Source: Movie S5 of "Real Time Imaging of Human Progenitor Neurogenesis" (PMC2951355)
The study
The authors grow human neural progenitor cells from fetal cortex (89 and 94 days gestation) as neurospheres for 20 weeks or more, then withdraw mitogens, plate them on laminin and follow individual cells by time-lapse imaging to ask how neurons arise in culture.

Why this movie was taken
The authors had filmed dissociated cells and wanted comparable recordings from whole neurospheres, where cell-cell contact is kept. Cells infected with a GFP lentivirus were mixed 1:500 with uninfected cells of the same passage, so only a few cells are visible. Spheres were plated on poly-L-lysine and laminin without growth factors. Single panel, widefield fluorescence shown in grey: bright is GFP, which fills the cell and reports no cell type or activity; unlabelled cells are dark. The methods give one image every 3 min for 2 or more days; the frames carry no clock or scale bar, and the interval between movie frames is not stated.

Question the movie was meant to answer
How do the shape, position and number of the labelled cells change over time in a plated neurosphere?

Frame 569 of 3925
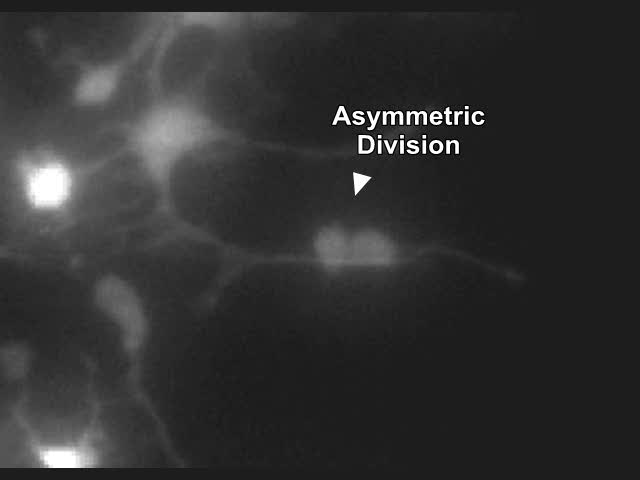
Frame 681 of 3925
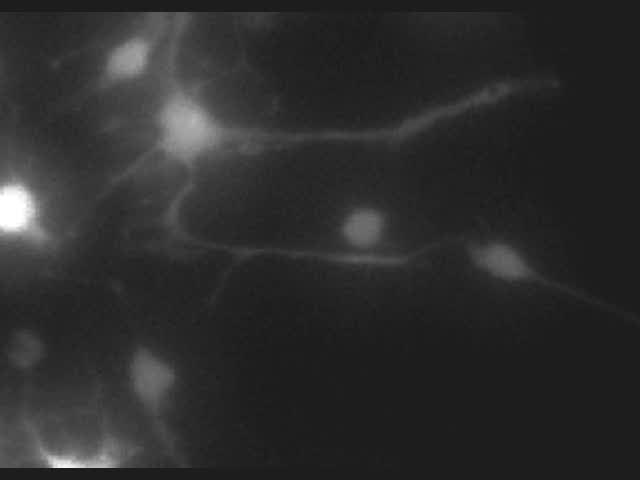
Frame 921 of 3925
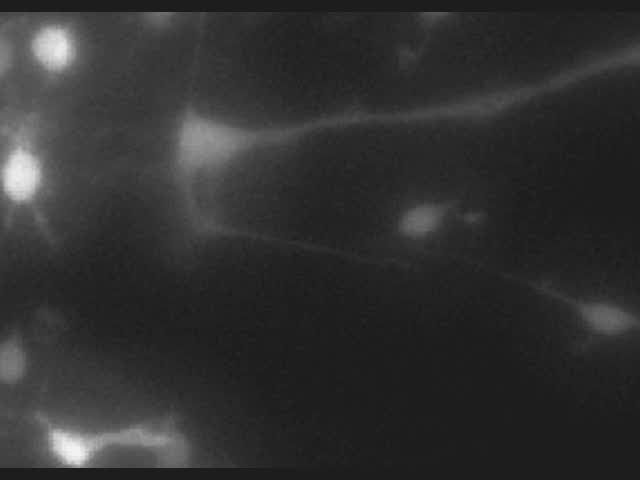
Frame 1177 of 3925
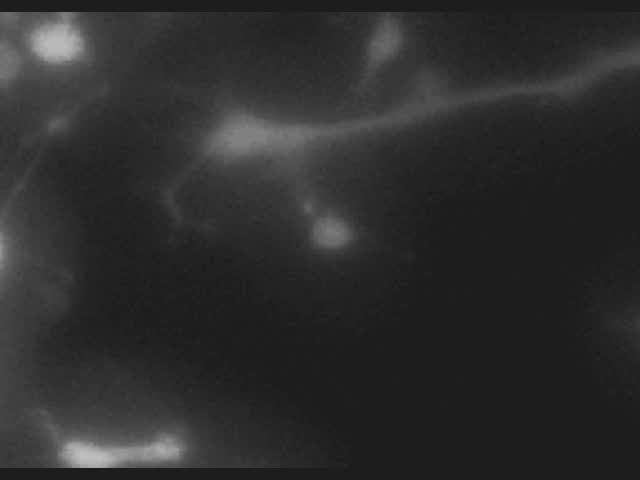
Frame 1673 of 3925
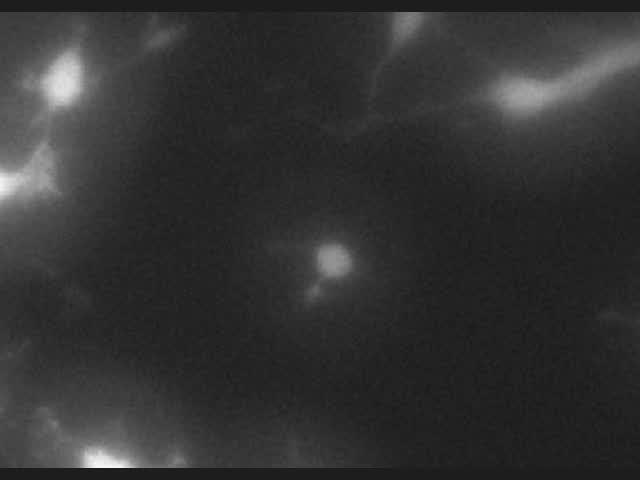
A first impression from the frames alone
The 'asymmetric' and 'symmetric' divisions look alike in early daughter behaviour. Seen: after the first division the outer daughter grows a long outward process and becomes a spindle while the inner one stays compact (561-681). After the second division, again, the outer daughter has a long tapering outward process and a spindle body while its sister is compact and lies sphereward (3921). The authors' labels refer to fate, yet early shape and direction show the same inequality. Inference: a positional cue, such as a gradient from the sphere, free substrate on the outer side or the guiding fibre, may set early daughter behaviour whatever the fate. The first division becomes distinct only later, when the inner daughter turns multipolar; the second pair is followed for too short a time.

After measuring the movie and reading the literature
Sister brain cells differ early, but not identically
In both filmed divisions the daughter on the outer side quickly grew a long outward process, but in the first it retraced its mother's old path and moved outward, whereas in the second it stayed almost still while its sister travelled back toward the sphere.

The decisive test, many divisions scored blind with fate stains, cannot be run here. This movie holds one division of each label, and direction relative to the sphere cannot be scored in the others.

The reader proposed that the asymmetric and symmetric divisions look alike in their first hours and that position may set daughter behaviour. The process part holds in 2 of 2: the daughter away from the sphere becomes a spindle and sends a process outward. Measured fronts advance at 5.3 and 5.4 px per frame, and somas are nearly equal within pairs.

The rest does not hold. Pair 2's inner sister makes several short-lived processes, read by eye, and is the traveller: 99 px sphereward in frames 3879-3921 against 14 px for its sister. In pair 1 the outer daughter goes 103 px outward in frames 603-659 against 4 px. Over longer windows the contrast shrinks but keeps its sign. The fast mover is outer in 1 of 2, which a single cue on the outer daughter does not predict.

The process source also differs. Pair 1's lies within 2 px of the mother's over 60 px, and up to 8 px farther out. Signal there disappears in frames 498-554 and returns. The paper describes such emptying and return, and human fetal radial glia do the same. Clipped background hides whether a filament stayed. Pair 2's process covers ground that the mother's processes did not occupy just before mitosis, while the sister leaves along a labelled fibre.

Other movies cut both ways. One daughter keeps the process in 2 of 2 other asymmetric divisions, S1 and S4. In S2, without a sphere, the legible pair of TuJ1-positive sisters is also unequal in shape early, so a sphere is not needed. S6's pair has opposed processes. S3, labelled symmetric, regrows one visible process near an old track, which weakens my split by label. Equal front speed also gives no sign of two mechanisms.

I give about 60% to two ordinary causes: a retained or retraced process in pair 1, and opposed dispersal of two neuroblasts in pair 2. These mechanisms are inferred. Local free space or unlabelled cells may also act.

Unequal new sisters are already known in mouse basal progenitor divisions. What remains is a caution: labels came from morphology and migration, yet this 'symmetric' pair is visibly unequal through its roughly 2 h of recording, and Figure 6F shows it without comment. That does not show unequal fate.

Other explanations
1. One positional cue, sphere gradient or free outer substrate (about 12%). For: the long process points outward in 2 of 2, with equal front speed. Against: the fast mover is the outer daughter in only 1 of 2; the S2 pair is unequal with no sphere, so a sphere is not needed for inequality. A local free-space cue is not excluded: in S2 the long process appears on the side away from a neighbouring cell. Agreement in direction in two divisions is weak.
2. Fibre guidance in both (about 13%). For: both lie on a labelled fibre and pair 2's inner daughter travels along it. Against: pair 2's outward process diverges from the fibre; pair 1's passes its visible tip. Unlabelled cells could guide unseen.
3. Pair 2 really has unequal fates (about 8%). For: shape and motion differ throughout about 2 h. Against: similar soma size; S2's unequal-looking pair is reported TuJ1-positive in both sisters. No stain here.
4. Misassigned process (about 5%). The neighbour's fibre underlies pair 1 until about frame 554; by 617-673 the process moves with the outer daughter.
Remainder about 2%.

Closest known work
PMC2951355 (source, opened): same divisions; one daughter keeps the process in asymmetric RG divisions; sisters' early behaviour not compared between division types.
PMC5290330 (opened, passages), nearest for pair 1: human RG basal fibre thins to near invisibility in mitosis and reappears in one daughter; the sister grows or migrates along it; in NE cells both regrow. Differs: fetal tissue and organoids.
PMC2398773 (opened, passages), nearest for pair 2: mouse basal progenitor giving two neurons whose processes become visible at different times, one first moving apically. Differs: mouse slice, promoter reporter.
PMC7619237 (opened, passages): pre-mitotic shape can set daughter asymmetry; mainly endothelial and neural crest.
Left as new: only the side-by-side measurement of two divisions in one human lineage (equal front speed, near-equal somas, opposite mover).

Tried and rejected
LoG tracking in frames 498-603 was dropped because the crop cut the inner daughter; soma segmentation from hand-checked seeds replaced it. Polar profiles of pair 2's inner daughter were rejected because of burnt-in labels. Unequal soma size was tested and not found. A difference in front speed between inherited and new processes was tested and not found; this went against the reading of two mechanisms. Frame jumps: the largest is the opening poster frame (1 to 8); a large one at 3816 is the second division itself. Retained filament versus regrowth was undecidable. Seven literature searches gave no paper comparing early process direction of sisters across both division types, nor did two more.

